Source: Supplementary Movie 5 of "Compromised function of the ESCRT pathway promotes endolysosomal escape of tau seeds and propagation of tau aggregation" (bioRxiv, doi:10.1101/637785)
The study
The authors use CRISPR interference (CRISPRi) gene knockdown in human HEK293T cells to look for cellular factors that affect how tau fibrils added to the medium seed aggregation of a tau reporter inside the cells.

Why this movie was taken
It follows added tau fibrils and the late-endosome/lysosome marker LAMP1 over time in cells carrying an sgRNA against CHMP6, a component of the ESCRT-III membrane-remodelling complex. A companion movie (Movie 4) shows non-targeting control cells. LAMP1 is endogenously tagged with split mNeonGreen (probably green). The fibrils carry a far-red dye (AF647 in the legend; the methods say AF555) and are probably red. Blue fills the cells and is probably the tau repeat-domain reporter K18-mScarlet-I; the frames have no colour key, so these assignments are inferred. Single panel, live spinning-disk imaging. The printed clock runs from 00:00 to 47:45 h:min over 192 frames, about 15 min apart; time is counted from fibril addition. Scale bar 20 µm.

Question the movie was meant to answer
Where are the tau fibrils relative to LAMP1-positive compartments over time in CHMP6-knockdown cells, and does the distribution of the tau reporter change?

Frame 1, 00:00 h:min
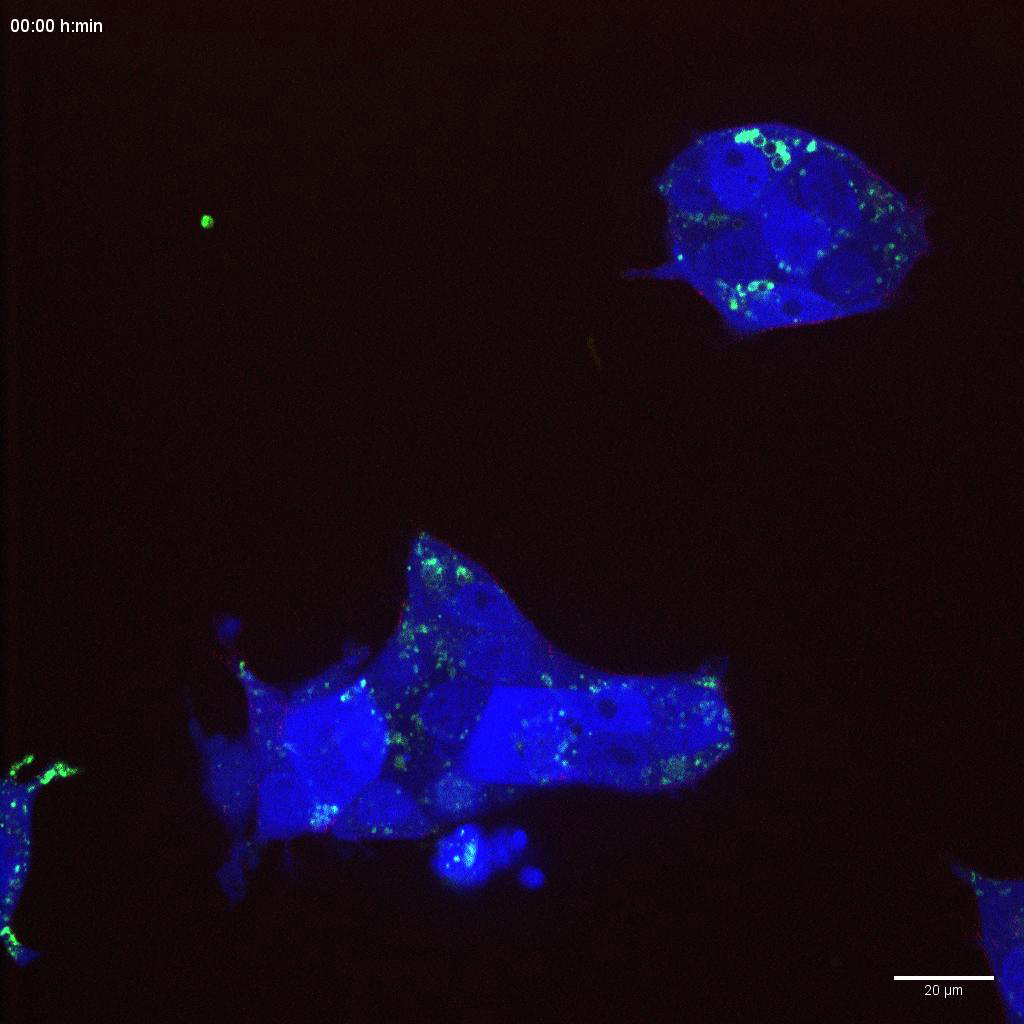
These HEK293T cells pose a containment problem: can endolysosomes hold swallowed tau fibrils away from soluble tau in the cytosol? From other work, tau aggregates bind heparan sulfate proteoglycans on the cell surface and are then taken up (PMC11710292), travelling on to LAMP1-bearing late endosomes and lysosomes. ESCRT-III sorts cargo into intralumenal vesicles there, and ESCRT-dependent lysosome repair counteracts tau escape (PMC13277937). CHMP6 links upstream ESCRTs to CHMP4 polymerisation, so its knockdown might let fibrils leak out and template aggregation of the K18 reporter.

At fibril addition, the cells have probably only begun to capture fibrils: sparse fibril signal dots the outer, medium-facing edges of the clusters, with little detectable inside LAMP1 compartments. The K18 reporter is still soluble in most cells, spread evenly through cytoplasm and nucleus and excluded from nucleoli; its level differs between neighbours, probably through unequal expression. LAMP1 marks scattered puncta and perinuclear groups, but some cells in the upper cluster carry hollow rings 2–3 µm across, so some late endosomes or lysosomes are swollen before fibrils could have acted. Control cells in Movie 4 also begin with occasional rings about 2 µm across, so rings alone do not point to CHMP6 loss. One rounded, blebbed cell beside the lower cluster is probably dying, so its concentrated reporter is not evidence of seeding.

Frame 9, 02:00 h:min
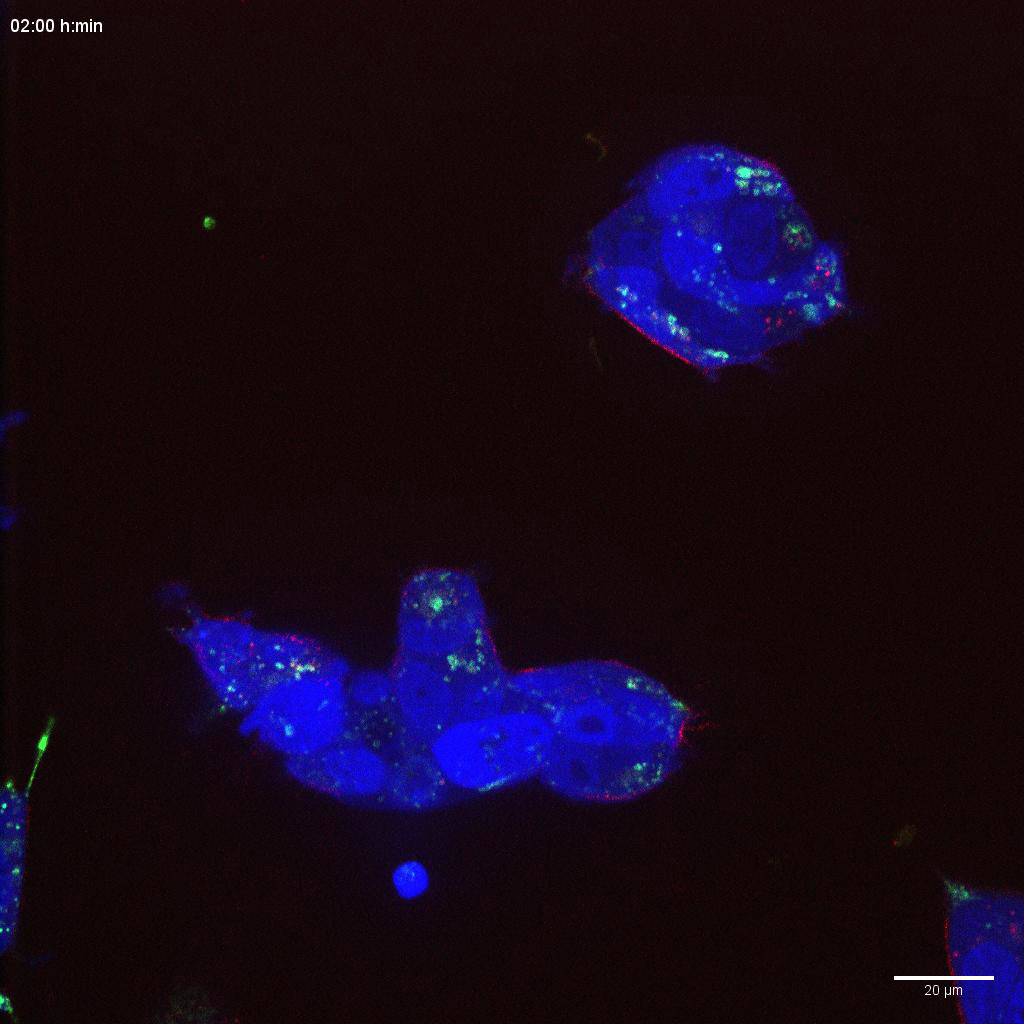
The cells are now moving from capturing fibrils to taking them up. Over the two hours, fibril signal builds along the medium-facing membranes, from scattered dots to nearly continuous rims, while cell–cell contacts stay mostly bare. This fits binding to exposed surface receptors, probably heparan sulfate proteoglycans, that outpaces internalisation.

In the second hour, fibril puncta become clear inside some cells, notably at one side of the upper cluster and in the tapered end of the lower one. Some overlap or touch LAMP1 compartments, so the first cargo has probably reached late endosomes or lysosomes. Others lack LAMP1 and may still be in early endosomes, although a single optical section cannot exclude cytosolic fibrils.

The K18 reporter remains diffuse, with no convincing new aggregates, so fibril entry has not yet produced visible seeding. Fibrils may still be contained, or any that escaped may have had too little time to template detectable aggregates. LAMP1 compartments continue to move and cluster, but show no clear further swelling.

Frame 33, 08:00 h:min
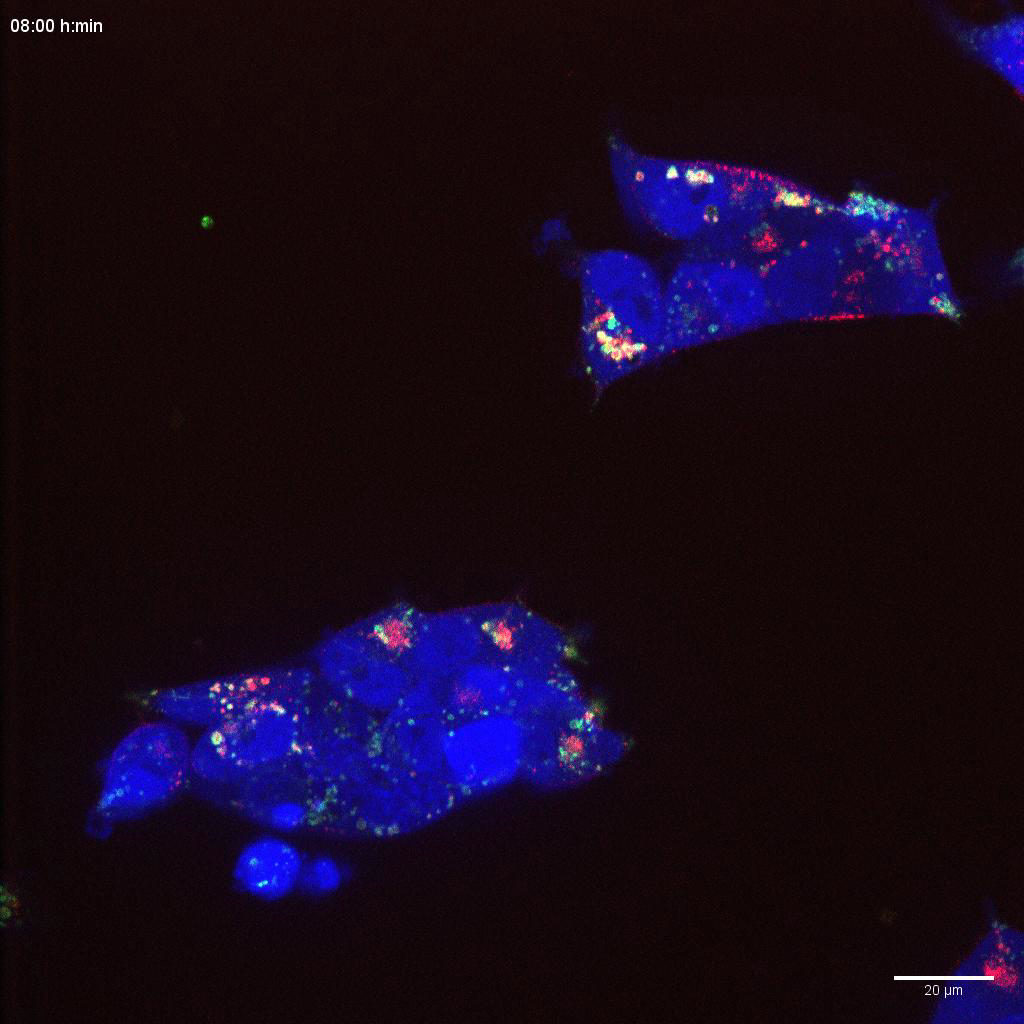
The cells have shifted from capturing fibrils to concentrating them deep in the endocytic pathway. Surface rims thin around much of the lower cluster but persist on exposed edges of the upper one, so supply has not run out everywhere. Delivery looks gradual: small juxtanuclear fibril patches appear from about 03:00 and are dense by 07:00.

Fibrils now occupy two kinds of site. In some cells, notably at one end of the upper cluster, they overlap enlarged LAMP1 compartments, consistent with lysosomal delivery. In others, they form compact groups of fine puncta with LAMP1 vesicles mainly around the edge. These are probably LAMP1-poor endosomes gathered near the centrosome by dynein, perhaps because CHMP6 loss slows endosome maturation. Cytosolic fibrils remain possible, and the control cells are needed to attribute the pattern to knockdown.

The K18 reporter stays largely diffuse and does not condense onto the fibril clusters, so uptake is still running well ahead of any visible seeding. Bright reporter in rounded bodies beside the lower cluster probably reflects dying cells.

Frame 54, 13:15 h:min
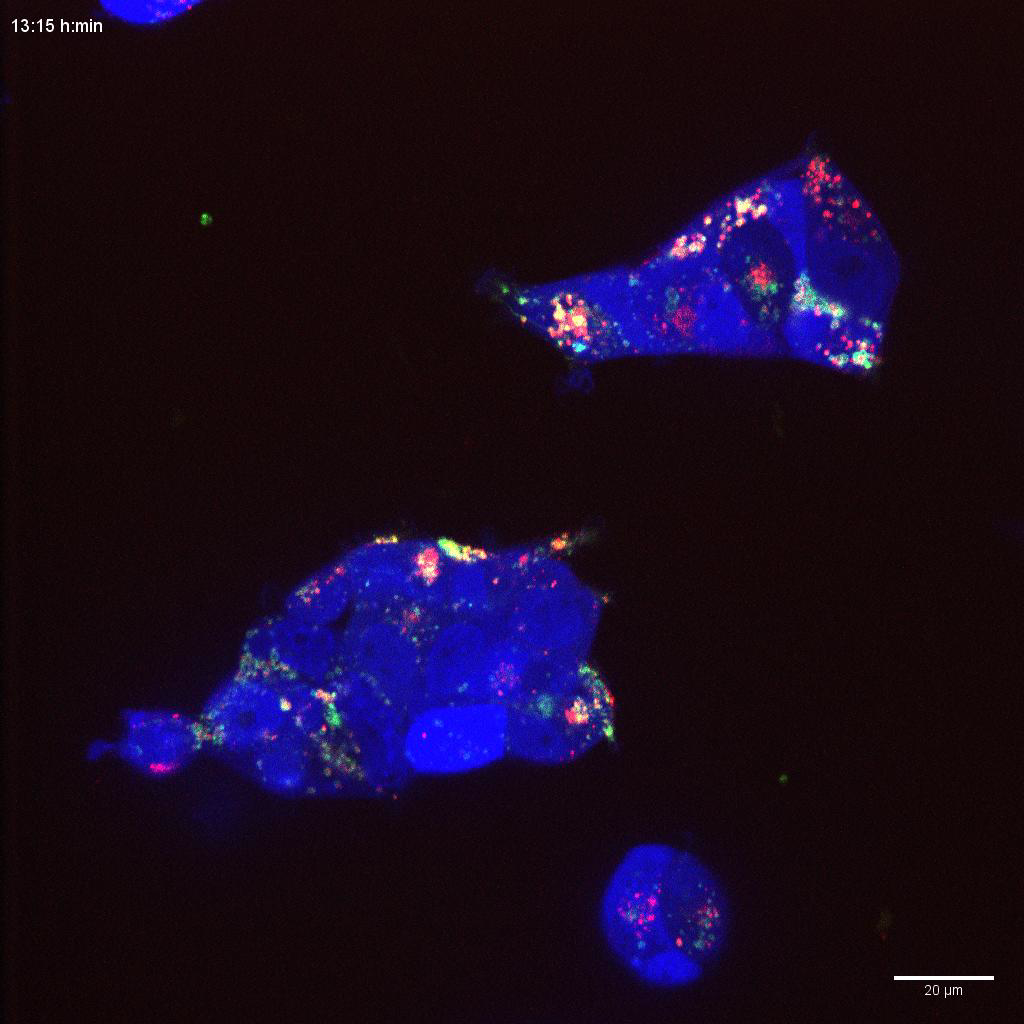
The cells keep adding to their internal fibrils while consolidating them into fewer, larger sites. Fibril-filled area inside the cells grows by roughly 40% from 08:00 to 13:15, yet the share overlapping LAMP1 stays near half, so delivery to late endosomes or lysosomes keeps pace with internal supply without overtaking it. The upper cluster loses most of its remaining surface rims by 13:15, while its fibrils gather in larger, rounder vesicles that often overlap LAMP1. This fits endosome fusion and maturation, with lysosomes probably digesting the amyloid core poorly.

Traffic remains uneven. In the lower cluster, two cells keep compact juxtanuclear fibril groups with LAMP1 mostly around them for over five hours, though some overlap increases. Their persistence favours a stable endosomal hub or slow maturation over brief passage, but cannot show that CHMP6 loss is the cause. The small cell at that cluster's tip still carries surface fibrils, so capture has not ended.

The K18 reporter still shows no convincing inclusions, even in the brightest expresser. Fibril-rich neighbours also stay diffuse, so abundant cargo alone has not yet produced visible seeding. Dim cells probably express less reporter, since no bright deposit accounts for depletion.

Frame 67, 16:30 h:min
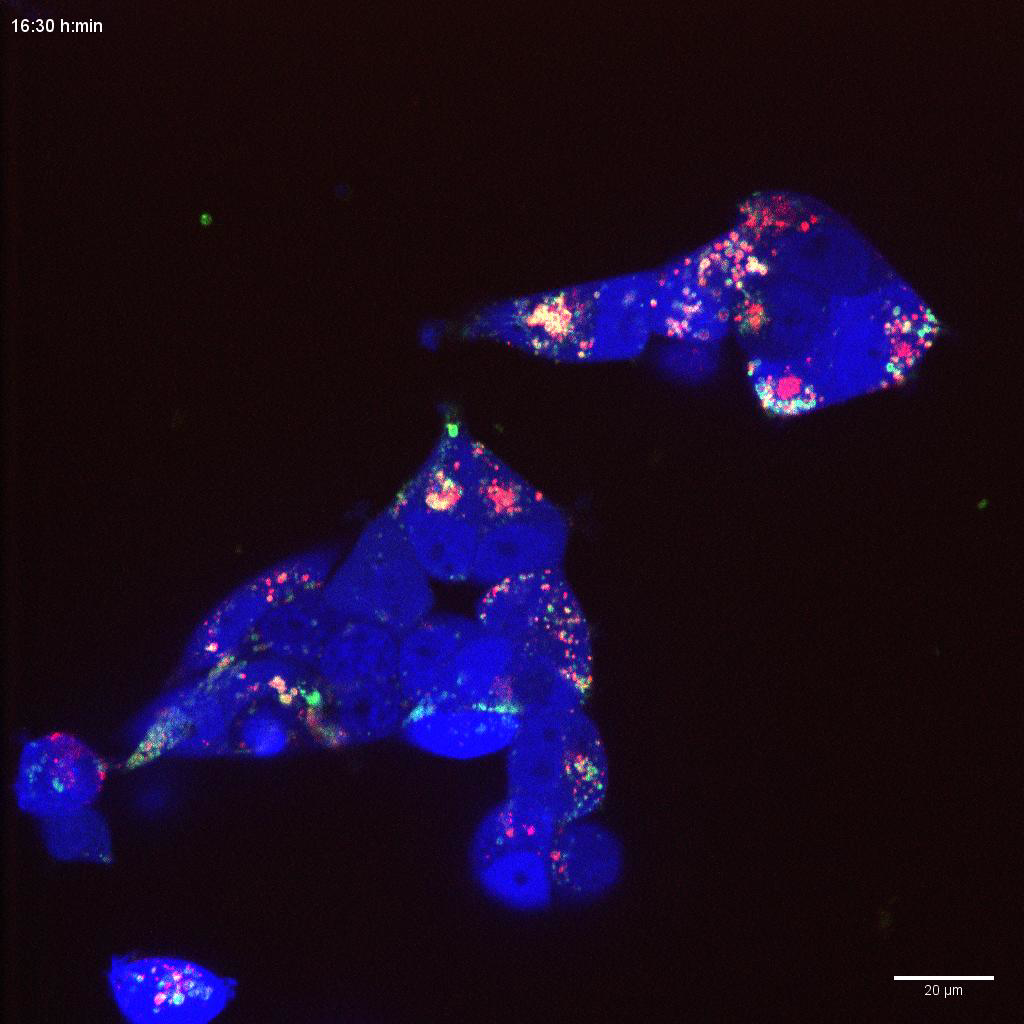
The cells keep sorting internal fibrils, and neighbours now diverge in how far that sorting has gone. At the protruding apex of the lower cluster, one juxtanuclear fibril group becomes heavily intermixed with LAMP1 by about 15:30, consistent with fusion or maturation into late endosomes or lysosomes. The adjacent cell instead gathers scattered puncta into a compact group that stays LAMP1-poor. Similar exposure has therefore not produced synchronous maturation.

In the upper cluster, a dense fibril mass becomes prominent only from 16:00 in a cell already rich in LAMP1, and LAMP1-positive rings crowd around it by 16:30. Clustering of endosomes is likely, though movement into the focal plane could make it look abrupt; a cytosolic deposit is not excluded.

The cells also remain motile: the upper cluster's tapered end separates and reconnects, while the nearby pair joins the lower cluster carrying its fibrils. Across these rearrangements, K18 stays diffuse even beside the new dense mass, so fibril compaction still shows no accompanying reporter aggregation.

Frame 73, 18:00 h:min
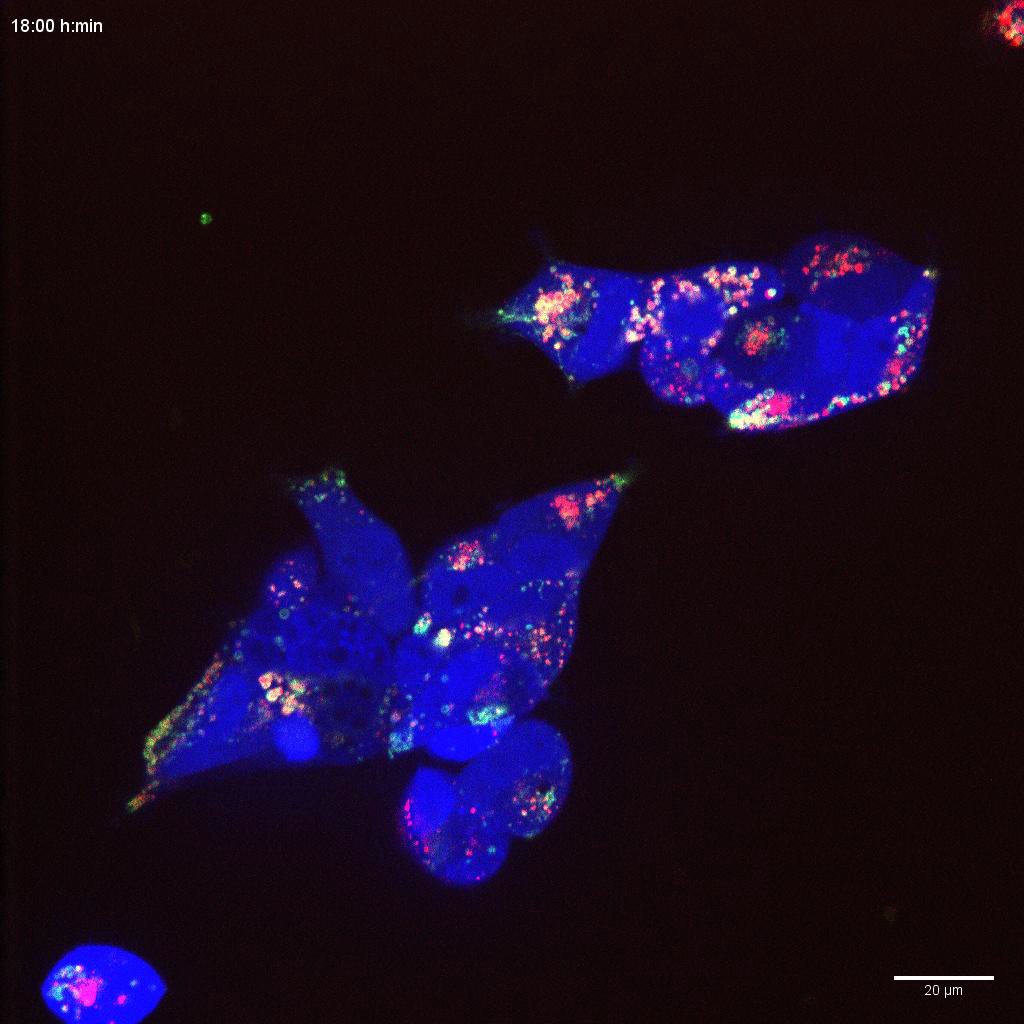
The cells keep concentrating fibrils, but compaction does not always bring them into LAMP1 compartments. In the left part of the lower cluster, two fibril-bearing vesicle groups converge from about 16:45 to 17:45 into one cluster of large, rounded, LAMP1-associated vesicles, consistent with dynein-driven gathering and perhaps fusion. In the isolated bright expresser, scattered fibrils form a denser mass, with much of the LAMP1 signal beside it. The upper cluster's dense mass likewise persists as its LAMP1 vesicles pack to one side, so it has not visibly matured into them; LAMP1-poor endosomes or a cytosolic deposit both remain possible.

My earlier reading of maturation at the lower cluster's apex needs softening: overlap there weakens by 18:00, so it may have reflected vesicles crossing or a changing focal plane. The cells meanwhile rearrange, opening a cleft in the lower cluster and retracting the upper cluster's tapered end. K18 stays largely diffuse, with no clear inclusions or cytoplasmic depletion, although small aggregates within the fibril masses could be missed.

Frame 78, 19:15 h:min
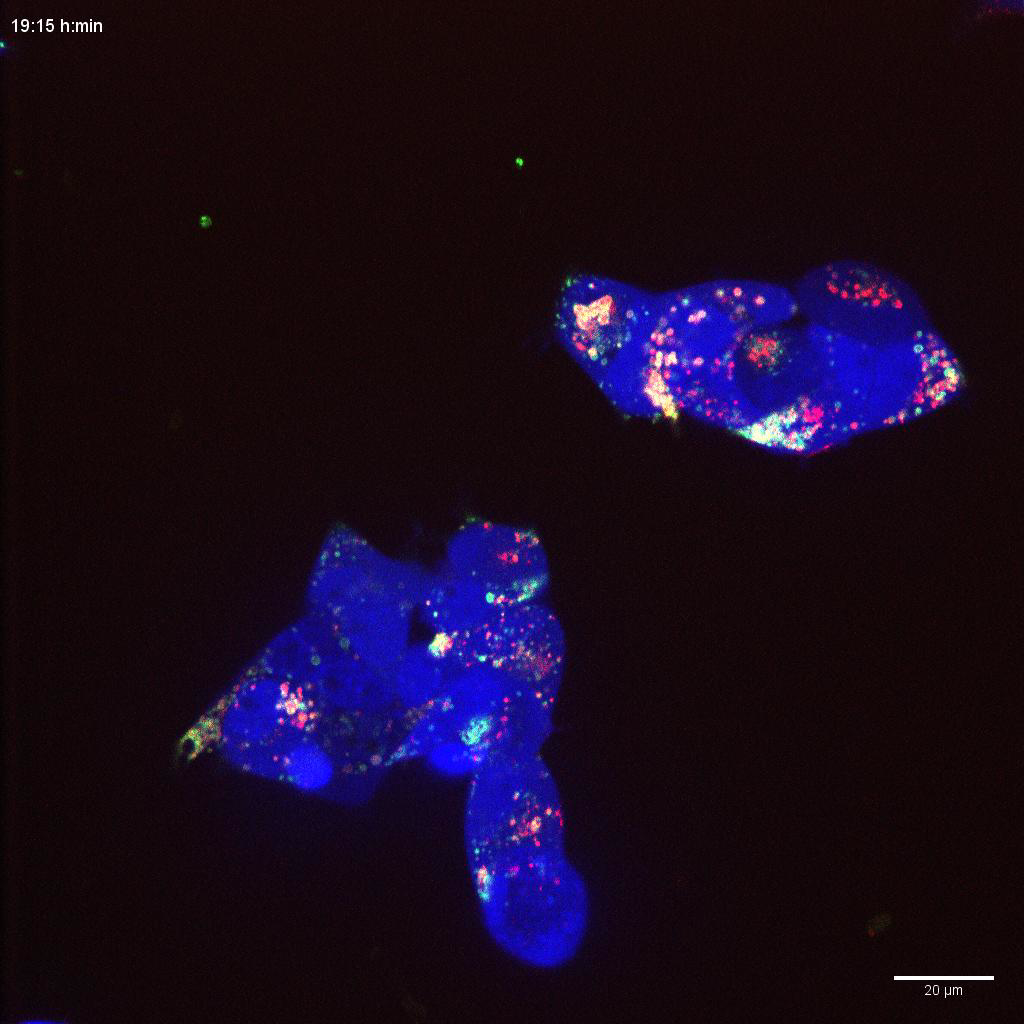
The cells reorganise how their internal fibrils are packed, and this bears on the upper cluster's dense mass. That mass loosens from about 18:30 into separate round puncta beside, and partly mixed with, a large LAMP1 patch by 19:15. A solid cytosolic aggregate would be unlikely to break up this way, so the mass was more probably a tight cluster of fibril-bearing endosomes. At the tapered end, the cell withdraws its thin process while its fibril vesicles condense into a compact mass that still strongly overlaps LAMP1, so compaction there need not mean escape.

The lower cluster retracts its long tips, probably by actomyosin contraction. Its apex cell's compact fibril group becomes sparser, through dispersal or loss from focus, whereas the large LAMP1-associated vesicles on the left repeatedly regroup but stay together.

K18 remains diffuse. The smooth, reporter-bright round body there neither grows nor attracts fibrils, so it still looks unlike a seeded inclusion.

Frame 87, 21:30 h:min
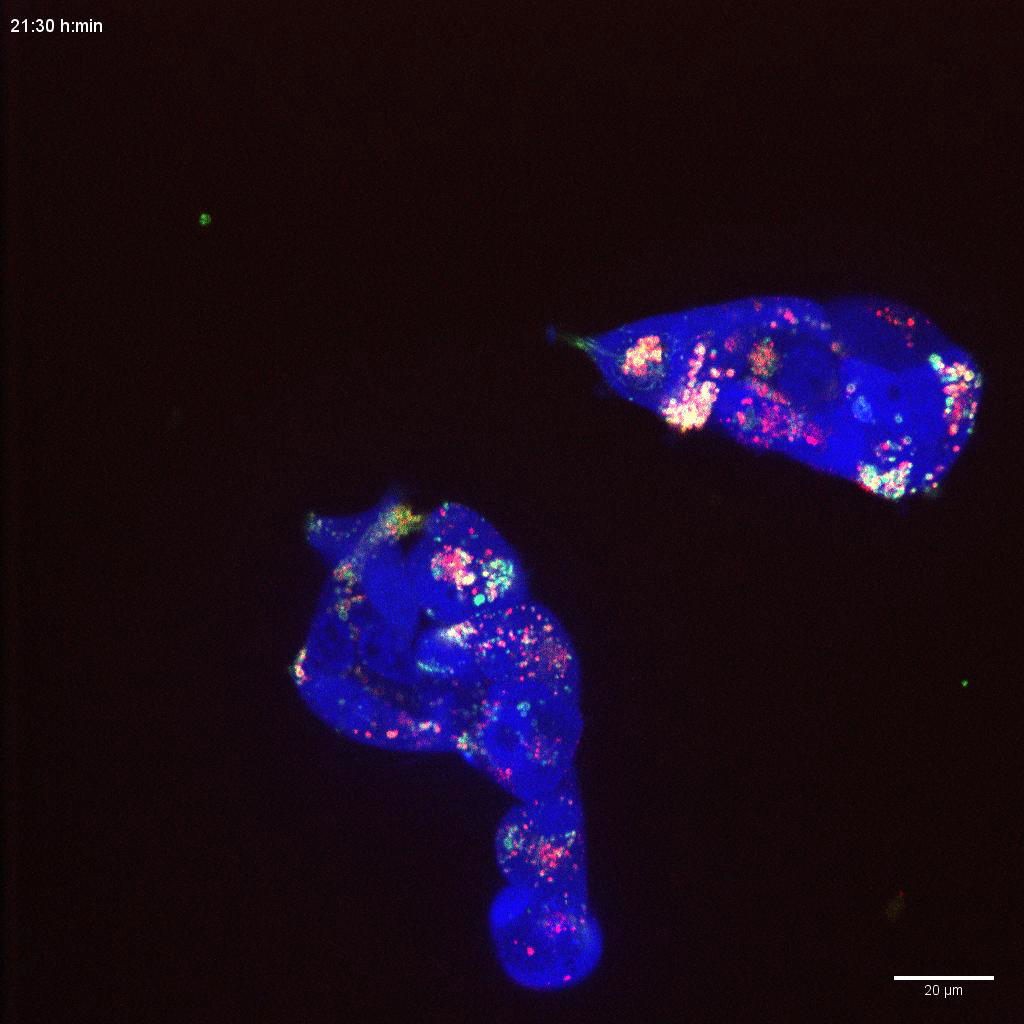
The cells are dividing their endolysosomes into fibril-heavy and LAMP1-rich, fibril-poor groups. In the lower cluster's apex cell, fibril vesicles come into view by 20:00 and by 21:30 form a large perinuclear group, partly bordered by LAMP1, beside bright LAMP1 vesicles holding little fibril. Such separation suggests incomplete fusion or maturation, although a changing focal plane contributes. In contrast, two cells at the upper cluster's tapered side pack fibrils into larger, strongly LAMP1-overlapping vesicles, consistent with lysosomal retention.

The upper cluster's large LAMP1 patch also carries fibrils across most of its area, while the LAMP1-poor fibrils beside it shrink to a small fraction by 21:30. They may have dispersed, left focus or acquired LAMP1. The LAMP1-poor fibril group nearby belongs to another cell. The lower cluster's left-hand vesicle group splits and spreads along the cell edge, showing that such hubs are reversible.

K18 remains mostly diffuse, with one exception. In a bright upper-cluster cell, a reporter-rich body first appears at 19:45, is about 4 µm across by 20:00 and is then present in every frame. LAMP1 faintly outlines it, fibrils do not fill it and the surrounding reporter is not depleted. An inclusion in a lysosome, an engulfed cell fragment or entry into focus could explain it.

